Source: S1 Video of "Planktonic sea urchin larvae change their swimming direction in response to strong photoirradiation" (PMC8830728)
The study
The authors shine strong light on planktonic sea urchin larvae, which swim with cilia rather than muscle, watch their swimming, and test which body parts, photoreceptor and nerve cells are involved.

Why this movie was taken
It is part of the first, basic description of behaviour. Living larvae of Hemicentrotus pulcherrimus, with no knockdown, drug or surgery mentioned, are in a dish of seawater and are at the water surface before the test. They are filmed in the dark condition, and strong light is then switched on during the movie, so the look of the background changes with the illumination. It is one panel, with no fluorescent marker; colours come from the lighting and the larvae themselves. A companion movie shows another species, Temnopleurus reevesii. Frame interval, scale, exact larval age, viewing direction and light intensity are not stated for this movie; other experiments used 4-5 day pluteus larvae. No clock or scale bar is visible in the two frames checked.

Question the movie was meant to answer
Does the position or movement of the larvae change when strong light is switched on, and if so, how and how soon?

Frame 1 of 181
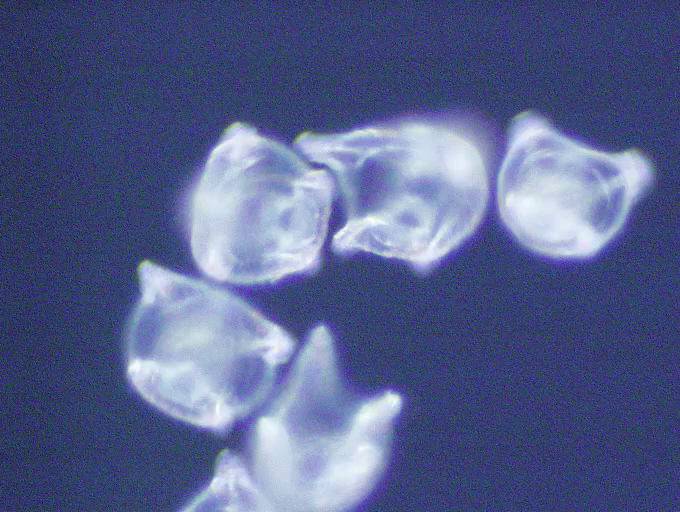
These are sea urchin pluteus larvae, transparent swimmers that have no swimming muscles and move by the beating of their cilia. Each body is a thin epithelium around a fluid-filled cavity, held in shape by calcite rods that extend into the arms. The bright struts running to the corners of several larvae are probably these rods, and the rounded shapes inside are probably gut. A ciliary band edges the arms and mouth region, though single cilia are not resolved here.

In plutei generally, the cilia drive water back along the body, so the animal swims arms first, often upward, and also gathers food. Neurons in and near the band, including those of the apical organ between the anterior arms, can alter the beat. The experiment asks whether strong light, sensed by photoreceptor cells, changes this ciliary output and so moves the larvae.

For now the larvae are in the dark condition, five largely in view and a sixth partly, gathered loosely at the surface. Most show short arms as corners around a rounded body, suggesting a view close to the arm-to-apex axis, while one lies more side-on. The bodies look intact and fairly sharply focused, so they probably share a similar depth. One frame cannot show whether they are swimming or hovering; it sets the baseline.

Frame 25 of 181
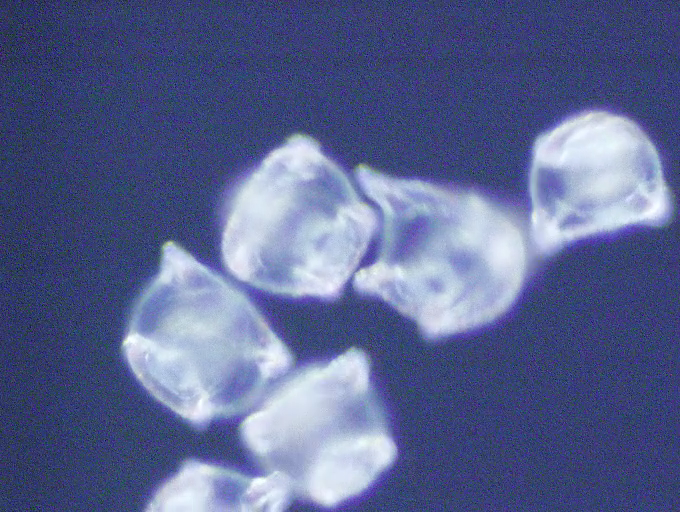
The larvae are swimming actively in the dark before any stimulus, but their cilia mostly turn them in place. The outermost larva makes the clearest turn, rotating clockwise by roughly 140 degrees at a fairly steady pace while barely leaving its spot. The lowest full larva tips over, mainly in the second half of the interval, so its tall arm foreshortens and its arm tips become corners. The touching pair and the larva on the opposite side of the group each turn clockwise by a similar 15 to 20 degrees. The pair swings around that larva, which stays in place, so the three move almost like a linked chain whose free end travels nearly half a body width.

Contact and shared ciliary currents probably couple these three, while the outermost larva spins many times faster on its own, so one water current is unlikely to carry them all. Plutei elsewhere swim upward although they are negatively buoyant (PMC4874563), so these larvae are probably still beating upward, with the surface blocking further ascent and leaving mainly rotation. Their similar focus fits a held depth. The illumination has not changed, so this is the spontaneous baseline, not a light response.

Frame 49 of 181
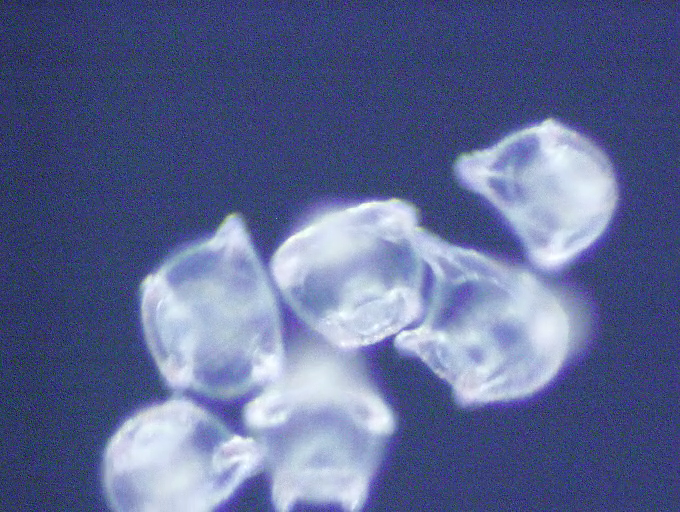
The larvae are still swimming under unchanged illumination, but their cilia now bring them closer together as well as turning them. The outermost larva rotates clockwise by roughly 60 degrees, faster in the first half of the interval, and then glides toward its neighbours. One partner of the touching pair and the larva on the far side both turn clockwise by about 30 degrees at a steady pace. The first swings around the second at a constant spacing, so they still move as a linked unit. The side-on larva holds its orientation more closely, turning under 10 degrees as it is carried along, and the partly hidden sixth comes further into view.

The outermost larva approaches from the opposite side, so a uniform current is still unlikely. Their ciliary currents may draw neighbours together near the surface, as described for other swimmers, but chance drift and contact could also explain this.

One larva pitches steadily until its rounded body end blurs out of focus while its arms stay visible. This tilt within the water column qualifies my earlier remark about similar focus. The crowding and turning are baseline behaviour, so neither alone would later count as a light response.

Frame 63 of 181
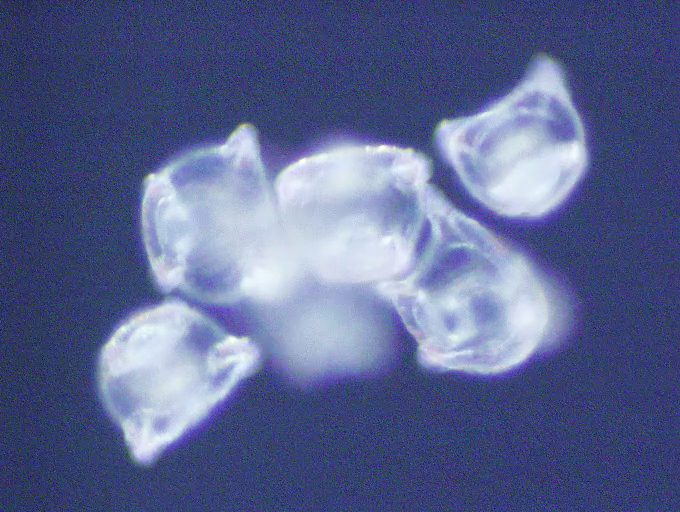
One larva leaves the depth of its neighbours before the light has been switched on. The animal that was pitching earlier now loses its arms as well as its rounded body end to blur, and it slips behind the central larvae. Several neighbours blur together mid-interval and then sharpen, which suggests a focus or surface-level shift, but this larva keeps blurring as they recover. It therefore probably ends up deeper. Once tilted, it may be beating its cilia along a non-vertical path, or no longer offsetting its weight; contact could also have pushed it.

The outermost larva, which had nearly stopped turning, resumes clockwise rotation and makes about a quarter turn, mostly in the middle of the interval. Most of the group also drifts in one direction, though unequally, so some shared flow or dish movement is more likely than I allowed earlier.

With illumination unchanged, a single larva sinking is baseline variation; a light response would need to involve many animals and follow the light.

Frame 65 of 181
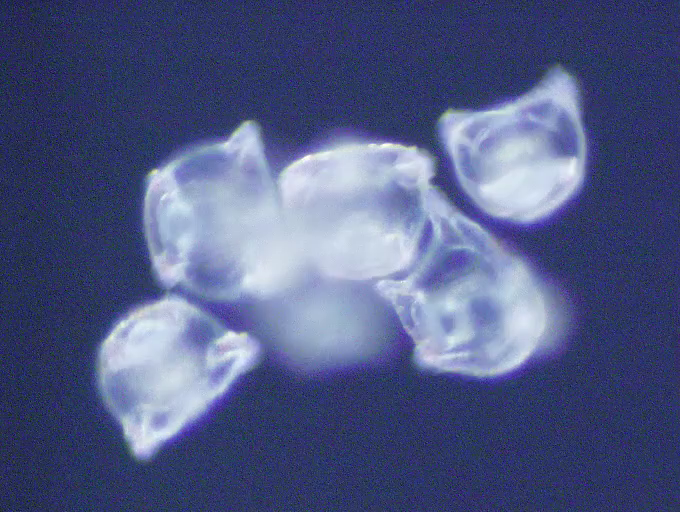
The outermost larva keeps turning clockwise, by roughly a further tenth to an eighth of a right angle, while its centre stays almost in place. Over so short an interval, that is close to its average pace since it resumed turning. Its cilia are therefore probably still beating unevenly around the body, giving torque with little net travel. The gut and skeletal struts turn with the arms, so the whole body rotates and the arms are not bending.

The other larvae hold their positions and angles almost exactly, so little shared flow is acting on them now. The deeper larva stays blurred behind its neighbours and does not return to their level, which supports a real depth difference.

The background looks slightly dimmer, but this could be camera exposure and does not show that strong light has come on. No group response is visible: the larvae neither scatter nor sink together.

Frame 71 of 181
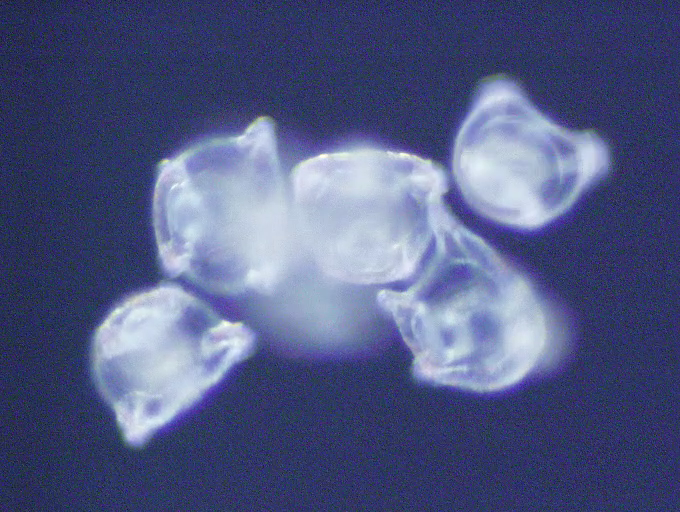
The outermost larva keeps spinning clockwise in the baseline state, turning roughly a further 55 degrees, with only a small shift of its centre. Rotation continues through the whole interval without reversal and is somewhat faster per frame than its earlier quarter turn. Its cilia are therefore probably still producing strong, uneven thrust around the body. It also begins to tilt: its arm tips blur and foreshorten while the body's rim stays defined and looks rounder. The stiff skeleton carries arms and body together, so this is probably pitching on top of the spin, not arm bending.

The other larvae keep nearly the same angles. The two upper members of the cluster slide slightly one way while the lowest edges the opposite way, which fits local ciliary flow or contact better than one shared current. The deeper larva shifts a little but remains out of focus.

The background shows no clear step in brightness, so the turning and tilting remain spontaneous variation, and the group does not descend together.

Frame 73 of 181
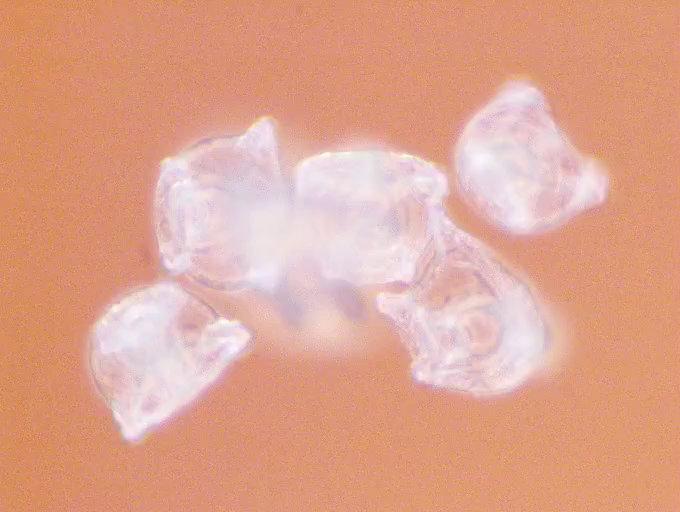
The larvae now receive the strong light, which came on somewhere in this two-frame interval, but their swimming has not visibly changed yet. The whole background brightens at once, so this marks the stimulus and is not a change in the tissue. The clustered larvae keep nearly the same places, angles and focus. The outermost larva turns roughly a further 15 to 20 degrees clockwise, close to its earlier pace per frame, so its cilia are probably still giving the same uneven thrust.

A response would need photoreceptor cells to absorb light and pass a signal, probably through neurons, to the ciliated cells. Even if this has begun, inertia is almost negligible at this size, so a marked change in ciliary beat should quickly alter movement; none is evident.

The deeper larva now shows two darker patches, probably because the lighting shows its blurred body differently. Its earlier descent cannot be part of the response.

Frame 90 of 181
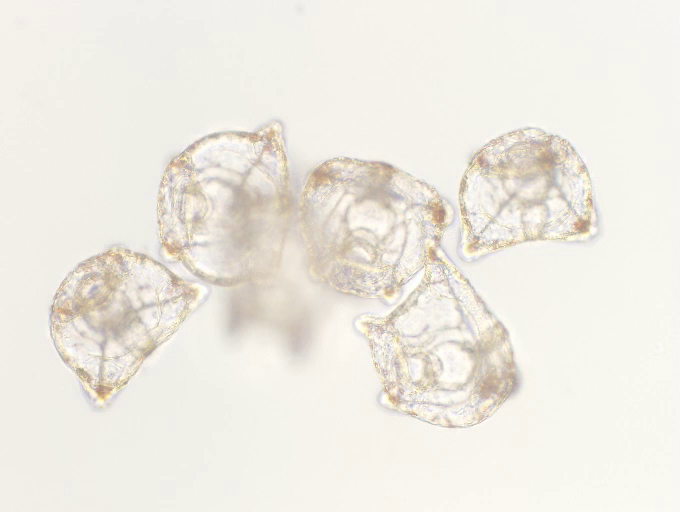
The larvae are visible again under strong light, and the five nearer animals are still in focus at about their earlier depth, so none has sunk away. The rising light overloads the camera and hides them from frame 75 to frame 89, so whatever their cilia did just after onset is not recorded. Frame 73 therefore caught only the start of the light.

The outermost larva has reappeared roughly 120 degrees clockwise of its frame 73 position. Continued spinning at its earlier pace would give this, but a pause or reversal in the gap cannot be excluded. Its rim and both arm tips are now sharp together, so its earlier tilt has lessened. The central larva has rolled into a rounder view, the larva on the opposite flank has moved about a third of a body width away from its neighbour, and the deeper one has shifted sideways, still blurred. These unlike changes resemble baseline variation. In a companion movie, the current in front of a single larva reverses within about 16 frames of the light, so a ciliary response may already have begun here, but none is evident.

The transmitted light now reveals the gut chambers and skeletal rods, plus dark patches near arm tips that are probably pigment cells, already present but poorly shown before.

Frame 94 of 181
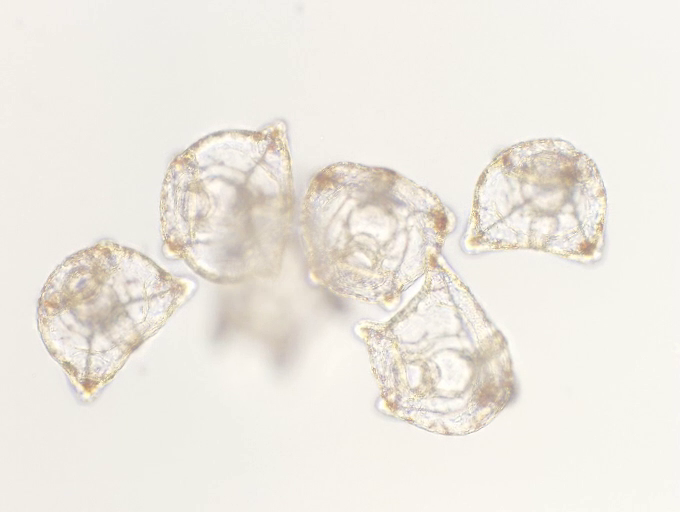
The larvae spread slightly under strong light: the two animals flanking the group move outward in opposite directions, each by about a tenth of a body width, steadily across the interval. A shared current or dish movement cannot explain that. The outermost of them turns only about 15 degrees clockwise, roughly 4 degrees per frame against about 7 to 8 just before the light, and the other hardly turns.

Slower spin could mean weaker or more even ciliary thrust. Spreading could follow if the ciliary currents that may have drawn neighbours together are weakening. Both are guesses from a few frames. The larvae were hidden just after onset, and earlier pauses in turning occurred before the light, so this may be ordinary variation.

The central and lowest larvae shift slightly together, still touching, and the five nearer bodies stay fairly sharp, so the group is not yet sinking. The deeper larva slides sideways, still blurred; the glare makes it hard to tell whether it is still descending.

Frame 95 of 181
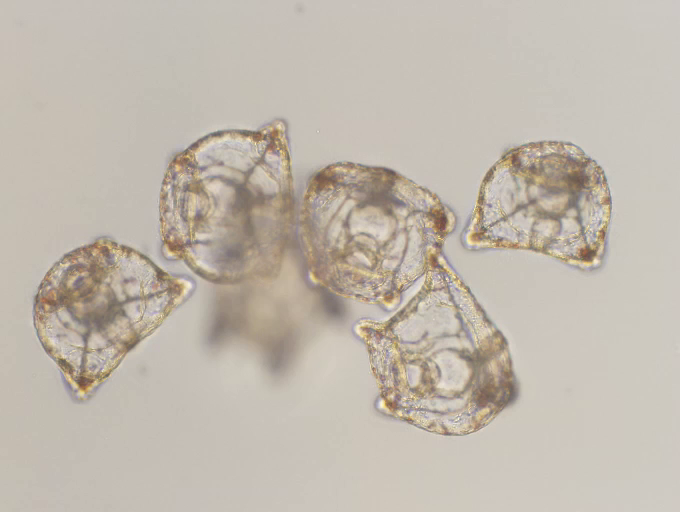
The two flanking larvae keep edging outward in opposite directions, each by only a few hundredths of a body width in this single frame. One turns clockwise by about 4 degrees and the other by perhaps 2. This continues the pace of the last interval, so their cilia have probably not abruptly stopped or reversed their beat. The three larvae between them barely move and stay in focus, so no collective descent has begun.

The whole field dims at once while the bodies stay in place, most likely because the camera lowered its exposure to the strong light; a real fall in illumination cannot be excluded. Skeletal rods, gut walls and pigmented spots now stand out, but these were present already, so pigment cells have not visibly responded. The deeper larva stays blurred in nearly the same place, its arms dark and soft-edged below its neighbours.

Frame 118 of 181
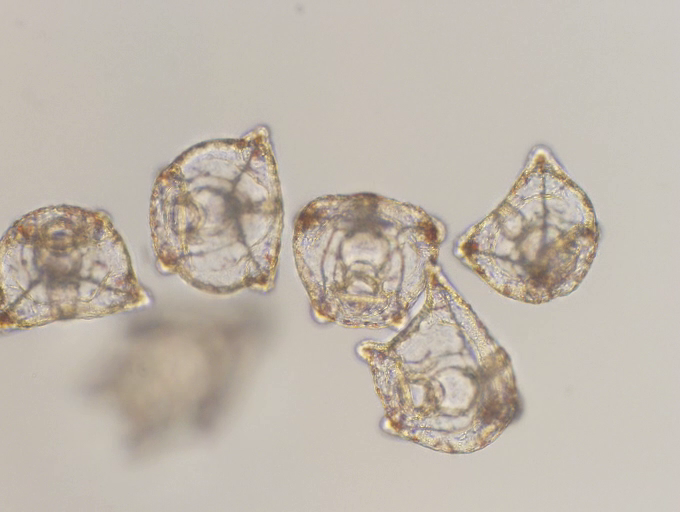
The five nearer larvae still hold their depth and keep swimming under strong light, so no collective descent has begun. The flanking larva farther from the deep one turns about 120 degrees clockwise, fastest early, slower midway, then somewhat faster again. Its cilia therefore still generate torque. It also reverses its outward drift and comes back toward the group, while the opposite flanker continues outward and turns about 35 degrees clockwise, mostly late. The spreading is therefore not yet a steady trend.

The central larva changes its sense of turning. It turned clockwise through the dark, but now rotates counterclockwise by about 13 degrees, mostly in the first half of the interval and while still touching its lowest neighbour. That neighbour meanwhile turns slightly clockwise and then back, so the two may be rolling against each other; a light-altered balance of ciliary thrust is also possible. The larva above the deep one levels until its previously hidden arm tip is sharp.

The deep larva slides out from beneath its neighbours and becomes more blurred and spread. With exposure now stable, this supports continued sinking. Light could have added to that descent, but since it began in the dark, this animal cannot show it.

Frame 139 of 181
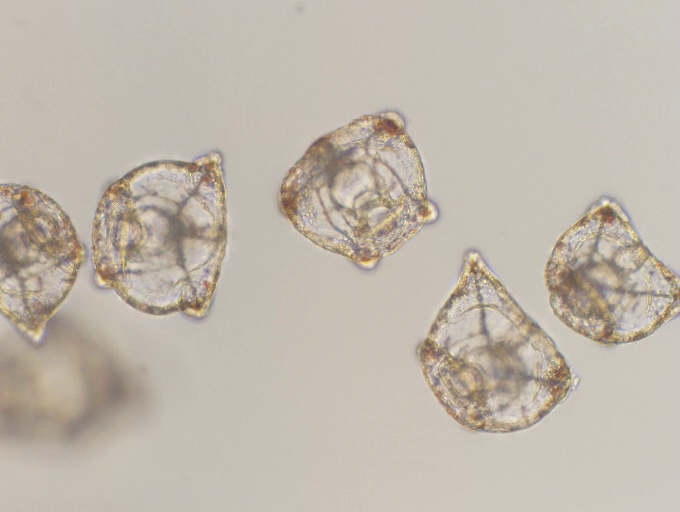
The larvae are dispersing under strong light, mostly after the first few frames. The flanker farther from the deep larva reverses its return and moves outward by about half a body width, while the opposite flanker and the larva beside it drift the other way. The central larva loses contact with its lowest neighbour and glides away, as that neighbour tilts and brings its skeletal rods into view. The mean spacing of the four nearer larvae that stay largely in view grows by about a third.

Motion in several directions argues against one current. This fits the idea that light weakens or redirects the ciliary flows that may have drawn neighbours together in the dark, but release from contact and chance swimming remain possible.

The cilia clearly still beat: the outward-moving flanker turns about 100 degrees clockwise, near its earlier pace, and the opposite one about 45. The central larva goes on turning counterclockwise, by roughly 45 degrees, fastest as contact loosens, so losing its neighbour could speed the turn but did not start it. All five nearer bodies stay sharp, giving no sign of collective descent; the deep larva drifts sideways, still badly blurred.

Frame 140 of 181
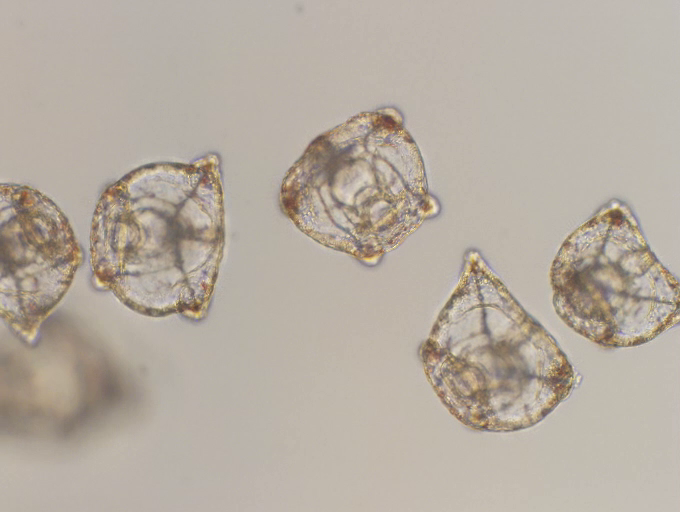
The larvae keep dispersing at about their recent pace, and their cilia are clearly still beating. The flanker farther from the deep larva moves outward by about 4% of a body width while turning some 4 degrees clockwise. The opposite flanker also turns a few degrees clockwise, and its neighbour slips slightly the other way.

The central larva, now free in open water, glides on and turns another 2 to 3 degrees counterclockwise. With almost no inertia, it would not keep spinning from an earlier push. This weakens my suggestion that lost contact explains its turn, leaving its own uneven ciliary thrust as the likelier cause, though neighbours' flows could add to it. The lowest larva hardly moves.

The five nearer bodies remain sharp, so no collective descent shows. The deep larva shifts sideways by a similar small amount, as blurred as before. The field dims slightly, probably through camera exposure, so this need not mean the stimulus has changed.

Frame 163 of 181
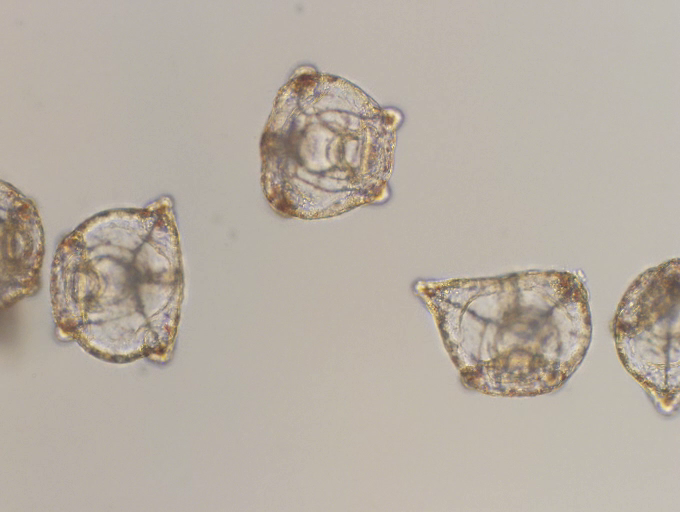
The larvae keep dispersing under strong light, and two of them now turn against the sense of the others. The central larva turns a further 40 degrees or so counterclockwise along a curving path. The lowest larva, slow at first, turns the same way and reaches roughly 55 degrees, mostly in the last half of the interval. The flanker beside it moves outward and still turns clockwise, by about 90 degrees.

The central larva has now kept up its counterclockwise turn well after losing contact, whereas it turned clockwise in the dark. This could reflect a light-triggered change in ciliary beat direction or balance, but cilia are unresolved and the change began while it touched a neighbour. Flow from the clockwise-turning flanker could help drive the lowest larva.

The larva nearest the partly exiting pair glides nearly half a body width with almost no turning and keeps its gap to one neighbour, so spreading is not uniform and local flow may contribute. Nearer bodies remain sharp, giving no sign of collective descent; the deep larva mostly leaves view.

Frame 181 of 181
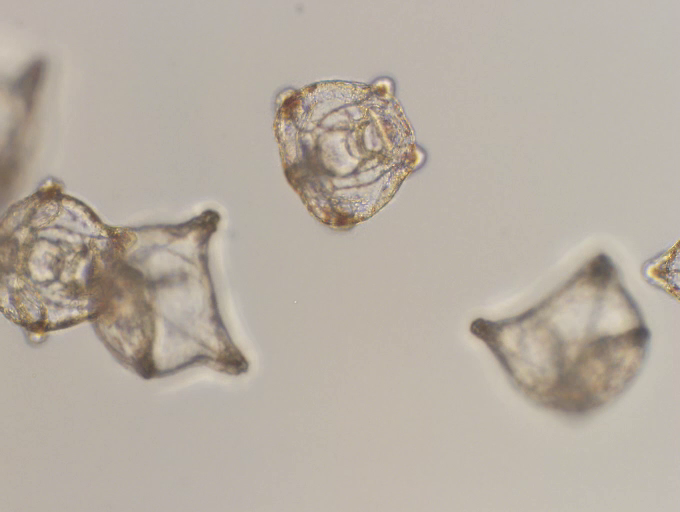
Two larvae from separate parts of the group now leave the surface layer under strong light, the first sign here that more than one animal is descending. The lowest larva and the one nearest the partly exiting pair hold their depth until about frame 172. Both then pitch, exposing the gap between their arms, and blur progressively from about frame 176. One slips beneath its sharp neighbour, which supports a real depth difference.

A jolt of the water or dish coincides with this. From frame 172 to 176 the separated larvae and a floating particle are all carried the same way, by roughly a fifth to a third of a body width, with the same small jerks. The shared timing may therefore come from this disturbance and not from the light, which began about 100 frames earlier. In other plutei, tilted animals are more likely to sink (PMC4874563). Light may still have contributed, if photoreceptor and nerve signals weakened or reversed the ciliary beat. The lowest larva's rounded end is blurrier than its arms, which fits sinking or backward swimming.

The central larva rides the same jolt but stays sharp, still turning counterclockwise by about 30 degrees, so departure is not general. Another blurred larva, perhaps the deep one, enters at the edge of view.

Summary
Plutei swim by ciliary beating, and neurons near the ciliary band can alter that beat. At the surface, the larvae's upward thrust is probably blocked, leaving mainly rotation and slow drift. In the dark (frames 1–72) they turned clockwise where this could be followed: the outermost spun alone, while neighbours in contact swung together like a chain. They gathered closer by frame 65. One larva tilted and left the focal layer around frames 49–63, before any stimulus.

Strong light is first seen at frame 73, and glare then hides the larvae from frames 75 to 89. When they reappear, five are near their earlier depth and turning continues. Between about frames 95 and 106 the central larva switched from clockwise to counterclockwise turning, while still touching a neighbour; the lowest larva turned the same way by frame 163. The group dispersed, mainly after frame 121. From about frame 172, two larvae that were not touching pitched and blurred, probably descending, just as a jolt carried the larvae and a floating particle the same way. Light may have weakened or redirected ciliary thrust through photoreceptors and neurons, but neither signals nor cilia are visible. The frame interval is not stated, so these delays cannot be converted to seconds.

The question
The movie answers partly. After light onset, position and movement changed late and unevenly. Frame 90 shows no collective descent; frame 139 shows dispersal; frame 181 shows two larvae tilted and out of focus, one beneath a sharp neighbour. Any response within frames 75–89 is hidden. Probable descent began about 100 frames after onset and was incomplete when the movie ends. Depth is inferred from focus and overlap, because the viewing direction is unstated. Light is a plausible cause: in companion movies the current in front of one larva reverses soon after the light, and a T. reevesii larva leaves the surface body first. Later work credits Opsin2, expressed near the anterior neuroectoderm, with light-dependent swimming (PMC12630818). Here, however, the jolt, one departure in the dark, few animals and no dark control of equal length leave causation unproven. Sinking and backward swimming cannot be distinguished.

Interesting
1. The central larva turned clockwise in the dark but counterclockwise under light from about frame 95, and the lowest larva joined it while a flanker kept turning clockwise (frames 139–163). Light might alter ciliary beat direction or left-right balance, though contact, neighbours' flow or changed body orientation could contribute. Confidence: low to moderate. Test: film single larvae and their cilia at high speed, with and without light.

2. Larvae gathered in the dark and dispersed under light: mean spacing of four larvae fell from about 1.6 to 1.3 body widths by frame 65, then rose from 1.4 at frame 90 to 1.9 at frame 139. Their ciliary currents may attract neighbours near the surface, and light may weaken or redirect them. Confidence: low, as drift and contact could explain it. Test: track flow with beads around single and paired larvae, with equal-length dark controls.

3. Pitching accompanied departure both in the dark (frames 49–63) and under light (frames 172–181), and each time a shared displacement of the group occurred too. Tilting may be a common route from the surface, since tilted plutei sink more readily (PMC4874563); light or disturbed water might start it. Confidence: moderate for the association, low for the mechanism. Test: film from the side in still water, compare live larvae with cilia-arrested ones, and jolt dark dishes.

